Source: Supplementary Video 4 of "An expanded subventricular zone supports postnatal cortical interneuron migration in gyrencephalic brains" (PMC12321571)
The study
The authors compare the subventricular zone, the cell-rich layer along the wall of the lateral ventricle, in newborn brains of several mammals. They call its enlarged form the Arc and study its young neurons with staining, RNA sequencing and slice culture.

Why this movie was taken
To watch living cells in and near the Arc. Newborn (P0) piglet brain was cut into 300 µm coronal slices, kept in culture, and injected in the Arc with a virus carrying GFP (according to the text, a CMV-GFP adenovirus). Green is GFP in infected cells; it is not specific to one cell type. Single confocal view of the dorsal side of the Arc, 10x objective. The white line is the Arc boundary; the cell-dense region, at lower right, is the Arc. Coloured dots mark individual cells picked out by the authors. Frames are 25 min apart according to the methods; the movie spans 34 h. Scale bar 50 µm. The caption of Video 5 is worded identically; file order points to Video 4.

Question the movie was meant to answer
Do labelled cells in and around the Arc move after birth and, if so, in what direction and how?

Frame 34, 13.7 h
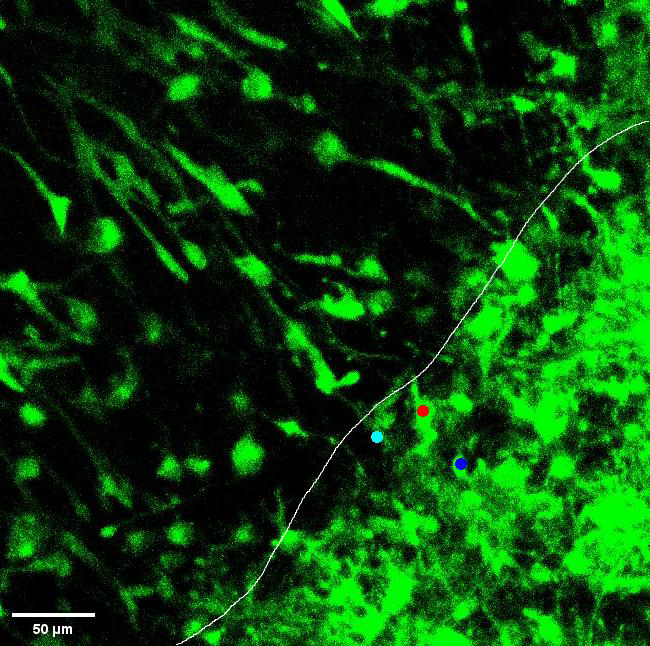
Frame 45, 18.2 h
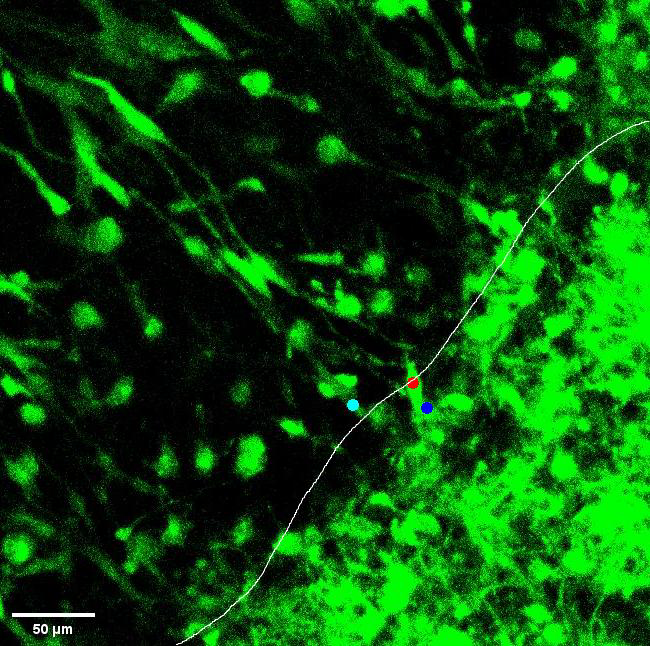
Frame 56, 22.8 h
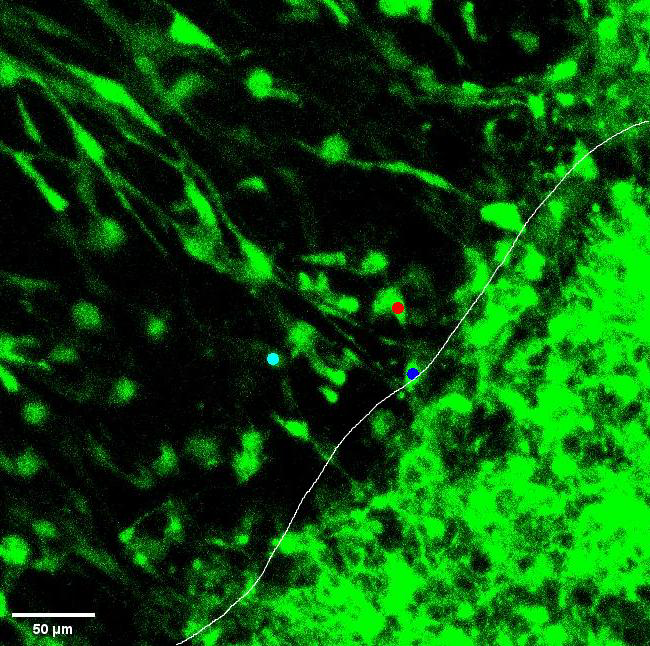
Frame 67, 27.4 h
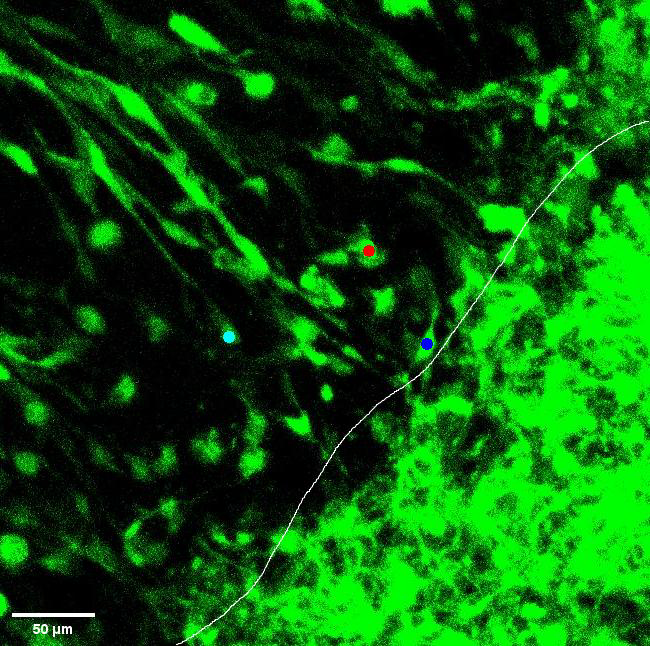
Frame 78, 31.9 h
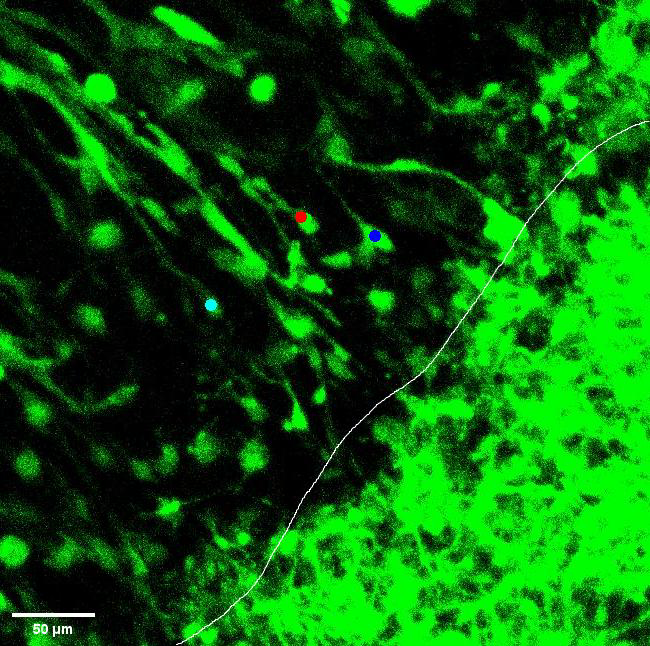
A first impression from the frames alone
A soma-like swelling travels into the Arc edge, and later a similar soma comes out along the same process, leaving a bright soma behind. Seen: a swelling moves along the process to the border between about 11 and 16 h. A large bright soma is obvious at the Arc end by about 20 h. Between about 22 and 24 h a spindle soma moves outward on the same line and then parks midway to the end, while the bright soma remains. The process keeps its course for about 20 h. Inference: this could be simple reversal of one cell, two cells sharing a fibre, or something more unusual, namely a cell that translocates to the Arc edge, divides there and sends one daughter back. In other cortical systems glia-like progenitors translocate their nucleus or soma around division. The division itself is not visible here, so that option is speculative.

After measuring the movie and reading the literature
Migrating cell nears Arc, then turns back
In one newborn piglet brain slice, a migrating cell crawls toward the cell-rich Arc, stops just outside it beside another cell, then crawls back out along the same line, with no sign of dividing.

Limits first: one event, one plane, no nuclear label, no cell-type stain. Division and identity can be judged only from outlines 25 min apart.

What is seen. A spindle-shaped cell comes in from the upper left, slides past a pale round cell outside the Arc, and sends a long process toward the Arc. Its soma follows, about 81 µm in 3.75 h, stops about 25 µm outside the drawn line for about 5 h, then returns about 51 µm in 2.5 h and parks. The round body hardly moves on the same kymograph and drift is about a pixel.

What the first reader got wrong. The process is the traveller's own, not the round body's. The bright soma 'left behind' is a separate object while the traveller's soma is still 49-57 µm away, with a nearly black gap until frame 40. That argues against a daughter of the traveller. But the bright soma was not there before the traveller's process: it appears from frame 36, within about two frames of the process tip reaching the Arc edge. Whether that is coincidence, focus or response is unknown.

Is it the same cell that returns? At higher thresholds its lobe stays separable in 12 of 13 frames from 40 to 52, moving smoothly; frame 49 is merged. Size is similar travelling in and out. Against this, the leaving cell is smaller than when parked, and the neighbour is larger afterwards; saturation may explain it, but a swap is not excluded.

Does it recur? A second unmarked cell in the movie probably reverses, from 151 to 99 to 169 µm from the line. It merges with a small body first and looks larger on the way out, so it is only probable. Video 5 shows none but is not a fair test. The automatic tracker failed on known cases; its 64 outward to 11 inward tracks nevertheless speak against inward travel being common.

Source and literature. The paper reports outward migration and resting phases, with unsigned speed. Fig. 3 and Supplementary Figs. 13, 14, 16 and 20 show no reversal. In embryonic mouse, interneurons turn back after touching radial glia (PMC1950908). The kind of event is known; the neonatal piglet setting is what remains.

Verdict: reversal of one cell beside an independent neighbour, about 83%. No division is seen; cause and cell type are untested.

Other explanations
1) Swap: A or part of A stays with B and another part or cell leaves. About 0.10. For: A's area drops on leaving and B grows; frame 49 merged. Against: separable lobe in 12 of 13 frames, B the larger body throughout.
2) A divides at the Arc edge and sends one daughter back. About 0.03. For: the area changes above. Against: the second soma appears 49-57 µm ahead of A's soma across a dark gap; no rounding.
3) Drift, focus or display artefact. About 0.02. Against: the round body hardly moves on the same kymograph, drift at most about 1 px. Focus change cannot be measured.
Remaining about 0.02: other.
Side questions, not exclusive. Origin of B: a daughter of the saturated Arc-edge mass, a cell emerging from it, or a cell entering the focal plane: cannot tell. Contact with B as the cue for the turn: untested; A stopped by frame 38, before the outlines bridge (frames 41-44), but its process touched the Arc edge earlier. The second, probable, reversal is about 100 µm from the line, and it too met a small body first, so it does not settle this.

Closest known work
Nearest, passages opened: PMC1950908, embryonic mouse interneurons. Same: some turn back after touching radial glia (11-19% depending on the part touched), move against the expected direction, and ventricle-directed cells probe the ventricular surface before moving up to cortex. Differs: embryonic mouse, genetically labelled interneurons, many cells. What is left as new: one clear and one probable example in neonatal piglet tissue next to the Arc, with a non-specific label. It cites Nadarajah et al. 2002 'Ventricle-directed migration' (not opened).
PMC5436574 (passages opened): human infant Arc slices, adenoviral GFP, leading process extension, nucleokinesis, trailing retraction; orientation varies by tier; no reversal in passages read.
PMC3236753 (only its reference list came back; abstract): multidirectional interneuron migration in neonatal mouse.
PMC2780296 (passages opened): tortuous, exploratory motility of mouse SVZ neuroblasts.
PMC9774038 (passages opened): directional control of interneurons, less close.
PMC7467727 (abstract only): outer radial glia, relevant only to the rejected division reading.

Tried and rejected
Automatic blob tracking (first attempt crashed): 64 tracks away, 11 toward by more than 15 µm, 5 flagged reversals; it failed its positive control (missed A and the full second case, whose tracks broke), so no rate is drawn, though its ratio speaks against common inward travel. Division test by area: saturated; part of it points against simple reversal (A smaller on leaving than when parked, B larger). Video 5 lower right: crowded crossings, no clean reversal. Kymographs on five further lines: mixed movement, not interpreted. My first statement that the second cell turned without contact was withdrawn after a check. Search on contact repulsion gave no close paper.

